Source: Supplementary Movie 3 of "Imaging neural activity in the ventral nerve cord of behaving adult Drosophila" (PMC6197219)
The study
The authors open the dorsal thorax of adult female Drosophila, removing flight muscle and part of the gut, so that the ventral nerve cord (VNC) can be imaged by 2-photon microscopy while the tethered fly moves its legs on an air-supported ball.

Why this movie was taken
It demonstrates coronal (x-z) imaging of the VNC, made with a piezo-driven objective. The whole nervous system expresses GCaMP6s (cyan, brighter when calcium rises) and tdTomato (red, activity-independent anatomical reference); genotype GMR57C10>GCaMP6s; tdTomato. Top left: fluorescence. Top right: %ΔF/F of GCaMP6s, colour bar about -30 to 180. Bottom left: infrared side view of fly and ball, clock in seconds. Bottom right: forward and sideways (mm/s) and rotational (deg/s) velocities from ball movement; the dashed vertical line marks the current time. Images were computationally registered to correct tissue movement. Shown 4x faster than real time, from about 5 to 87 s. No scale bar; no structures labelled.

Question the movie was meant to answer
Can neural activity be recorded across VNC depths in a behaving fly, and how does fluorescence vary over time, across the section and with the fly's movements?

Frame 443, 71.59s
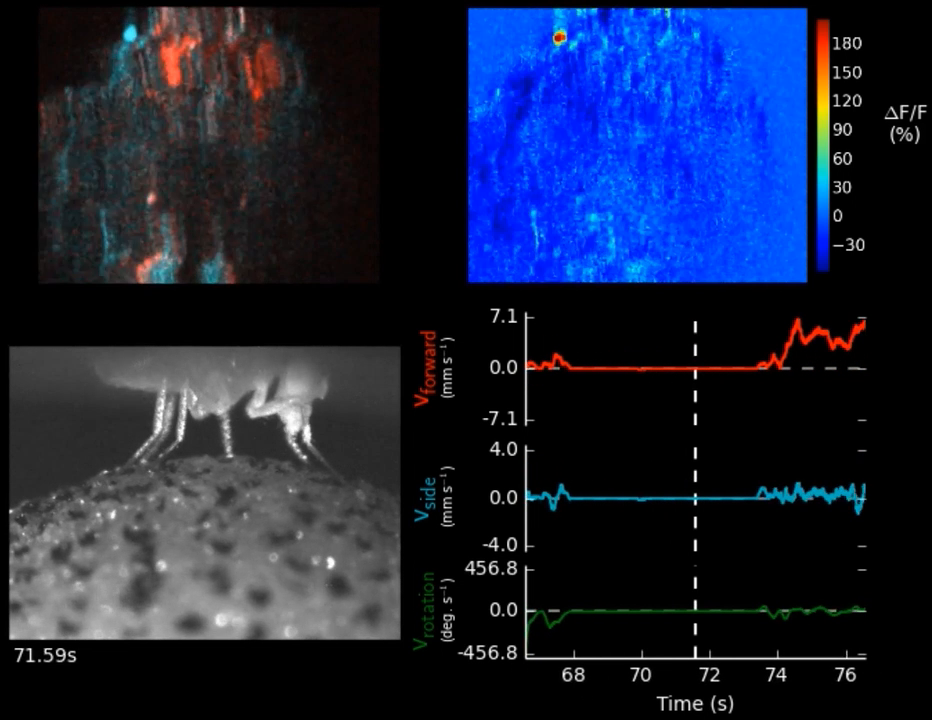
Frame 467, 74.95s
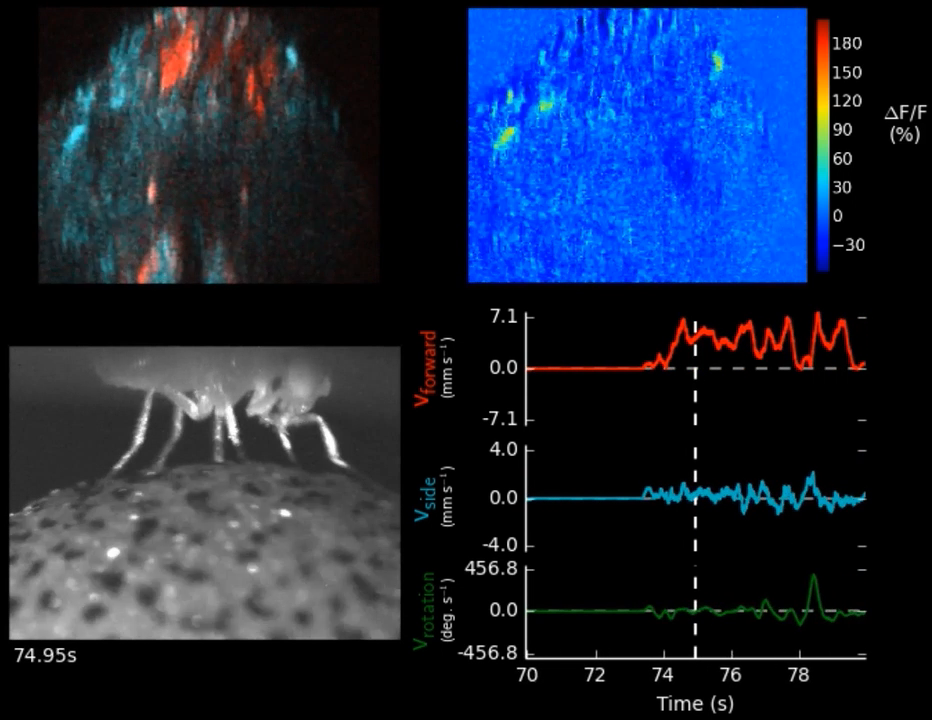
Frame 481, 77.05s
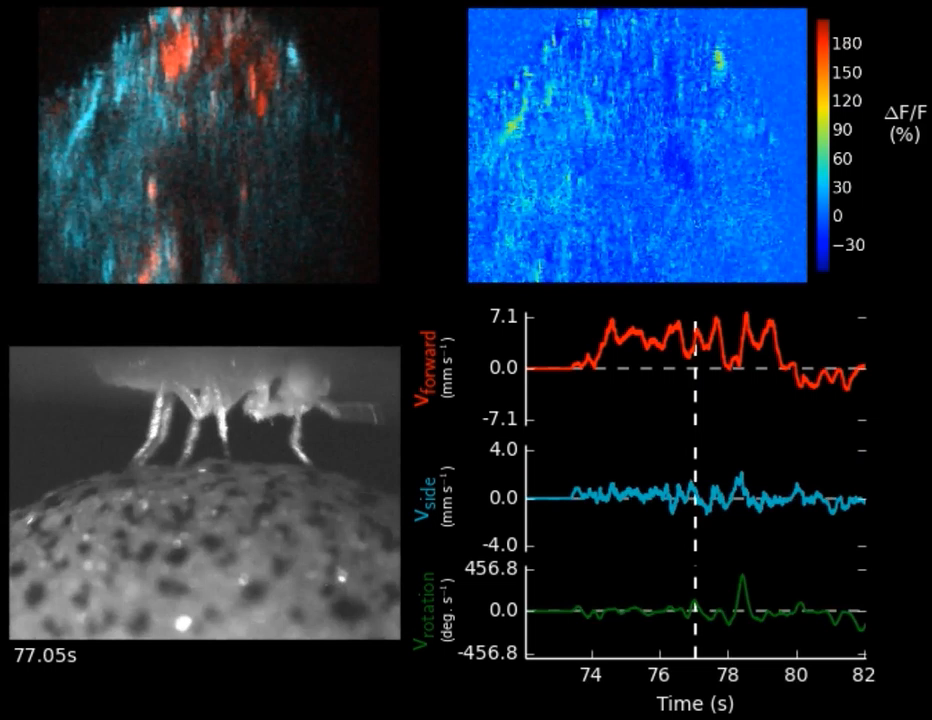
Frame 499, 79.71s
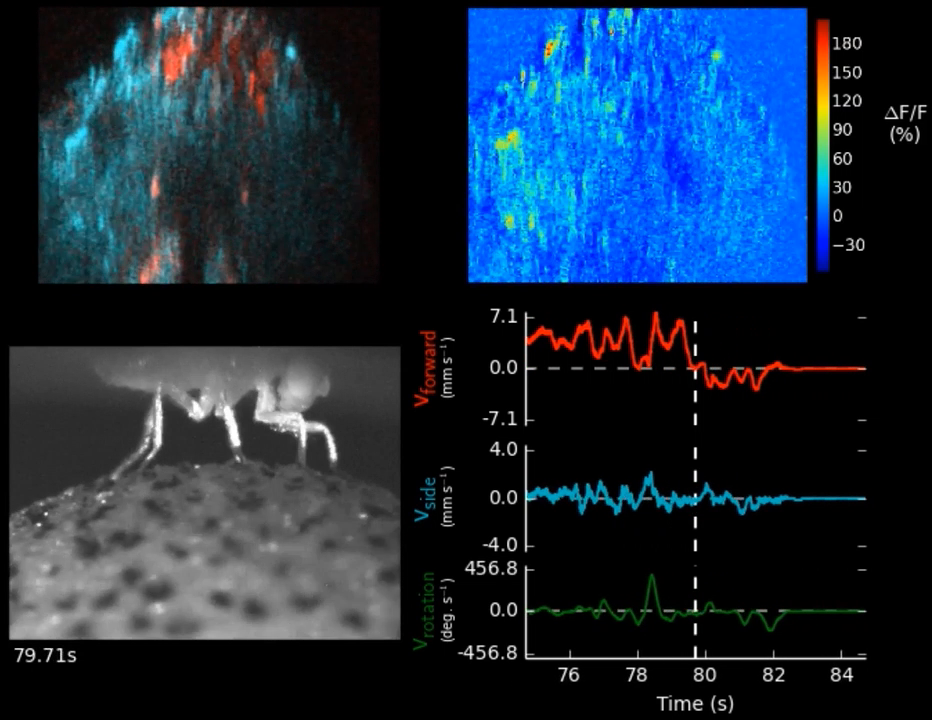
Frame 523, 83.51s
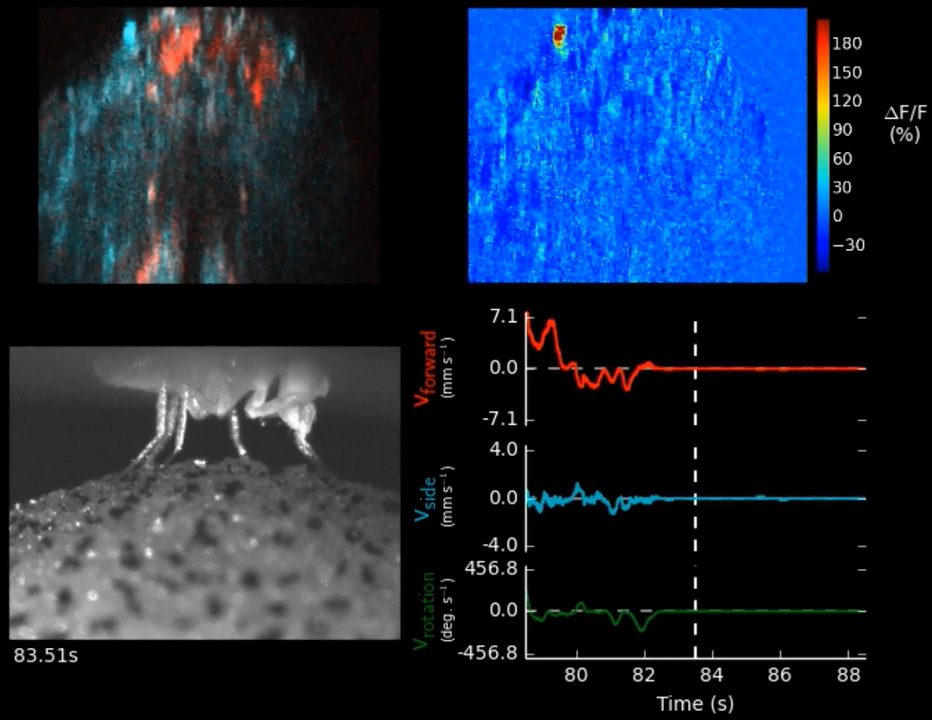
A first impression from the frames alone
One dorsolateral site exceeds 180% ΔF/F during proboscis extension while the rest of the section falls below baseline. Seen: in the stands at about 68-73 s and 82-87 s the proboscis extends (about 68.7 and 82.7 s). In under a second one compact site saturates the scale and mostly stays there, while the half average sinks to about -18 to -21%. The site is gone around proboscis retraction and renewed stepping (73.5-74.0 s). A smaller spot of the same kind appears in the 26-29 s stand. Inference: neurons linked to feeding, gut or a resting state may fire here when the leg circuits are quiet. Other work reports ascending neurons that encode proboscis extension (PMC10076225). The main alternative is that the extending proboscis or remaining gut pulls a resting-bright structure into the plane: the site switches within about 0.4 s against the opposite spot, and it flashes at 31.4 and 32.7 s without extension.

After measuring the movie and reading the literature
Bright spot during proboscis extension reflects tissue movement
In one movie of one fly, a spot in the nerve cord that seems to light up when the resting fly extends its proboscis most likely appears because the cord shifts through the imaged slice and brings an already bright structure into view.

When this tethered fly stops walking its leg neuropil goes quiet, it sometimes extends its proboscis, and one compact dorsolateral spot then seems to burst into activity. The tests that would settle why (a calcium-insensitive label, volume imaging, a glued proboscis) cannot be run on this movie, and all counts are from one fly.

The spot is real in the pixels. It is strong in 2 of 4 stands with extension, flickers in one and fails in one. It exceeds 90% ΔF/F in 20 of 31 proboscis-out images and in 30 of 169 others. It comes on 0.8-0.9 s after extension, reaching 145-178%, while the brighter half sinks to about -16 to -19%.

The evidence favours moving tissue. A bright spot on the opposite flank contains tdTomato, which does not respond to calcium. That tdTomato is low in 19 of 20 extension images with the site on and in 0 of 11 with it off. An oblique tdTomato profile elsewhere nearly doubles in extension. At 72.0 s, with the fly still, the two spots swap for one image and swap back. Red-dominant pixels far from both spots predict the site during extension in held-out blocks (r=0.91, AUC 0.99). Drops of 124 to -20% in about 0.3 s look too fast for GCaMP6s, by general knowledge.

Some results cut the other way. A tdTomato model trained without extension fails on extension images (r=0.19; predicted mean 26, observed 103). Of the 12 other images most like the stand, only 3 show the site, and in two of them the opposite spot stays bright. So the shift is not one simple displacement, and extra activity inside the structure remains possible: the green display saturates, so no ratio can be recovered. I put movement at 85% and movement plus activity at 9%.

What pulls the cord, in which direction, and what the structure is are untested. The surrounding decline is separate and real: neuropil GCaMP halves while tdTomato stays at 46-49, as the source paper's Fig. 2 would lead one to expect.

The passages, Figs. 1-2 and supplement I read do not mention this spot; they acknowledge deformation and correct it only within the plane. The nearest neural result, proboscis-extension ascending neurons, ramps over many seconds. False signals from axial movement are well known. Movie 4 shows no comparable spot or shift, in another plane, although the test detects an implanted one. This is a caution for reading Movie 3, not new biology.

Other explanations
(A) Mixture: movement brings the structure in and it is also more active in extension, about 9%. For: the non-extension tdTomato model under-predicts the site in extension (26 against 103); matched anatomy gives the site in only 3 of 12 other images. Against: an extension plane outside the training range gives the same failure; tdTomato within extension separates site on from off almost perfectly (AUC 0.99); no clear ramp. The saturated display prevents a green/red ratio.
(B) Pure proboscis or feeding neurons, about 3%. For: 20 of 31 extension images against 30 of 169 others. Against: fails in 1 of 4 stands, flickers in another, 0.8-0.9 s late, single-image dropouts, tdTomato loss opposite in 19 of 20.
(C) Pure resting-state neurons, about 2%. For: strong in two stands as the background falls. Against: 30 of 169 images outside extension, many in walking, exceed 90%; same speed problem.
(D) Registration warp, about 1% alone: it would have to remove tdTomato on one flank and add a profile elsewhere; Supplementary Fig. 4 shows such artefacts occur, with convergent fields and low lambda, whereas Movie 3 used lambda 10,000.
The background decline after walking stops is a separate, real effect.

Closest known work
Nearest: PMC10076225 (opened by passages). PE ascending neurons ramp over trains of spontaneous extensions at rest. Same behaviour; differs in sparse lines, connective axons, integration over >10 s. It also notes behaviourally induced motion artefacts.
PMC9518861 (opened by passages): movement makes false GCaMP signals that a red channel reveals; same logic, in C. elegans.
PMC7318612 (opened by passages): axial shifts of microns mimic activity in running mice; same artefact class.
PMC9411199 (opened by passages): gut or respiratory tissue movement can occlude the cord; large inter-frame motion in the connective; not tied to the proboscis.
PMC6197219 (source, opened by passages).
PMC5315463 (title and opening only): proboscis motor neurons.
Left as new: only that proboscis extension coincides with an apparent through-plane shift in this movie, a case of a known artefact.

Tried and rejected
A check counted 599 distinct images because colour channels were counted separately; redone with 200. A continuous proboscis-template trace was confounded by forelegs, so epochs were set by eye, and their edges differ slightly between checks. The oblique profile alone is a poor predictor in extension (rho -0.02). A tdTomato model trained without extension fails on extension. Movie 4 map: GCaMP maximum 17.5 against null 30.3, red 24.0 against 42.5, so no motion was detected there either; implanted spots of 60 and 120 levels gave 59 and 118 against 29. A GCaMP6s decay source was searched for without success.

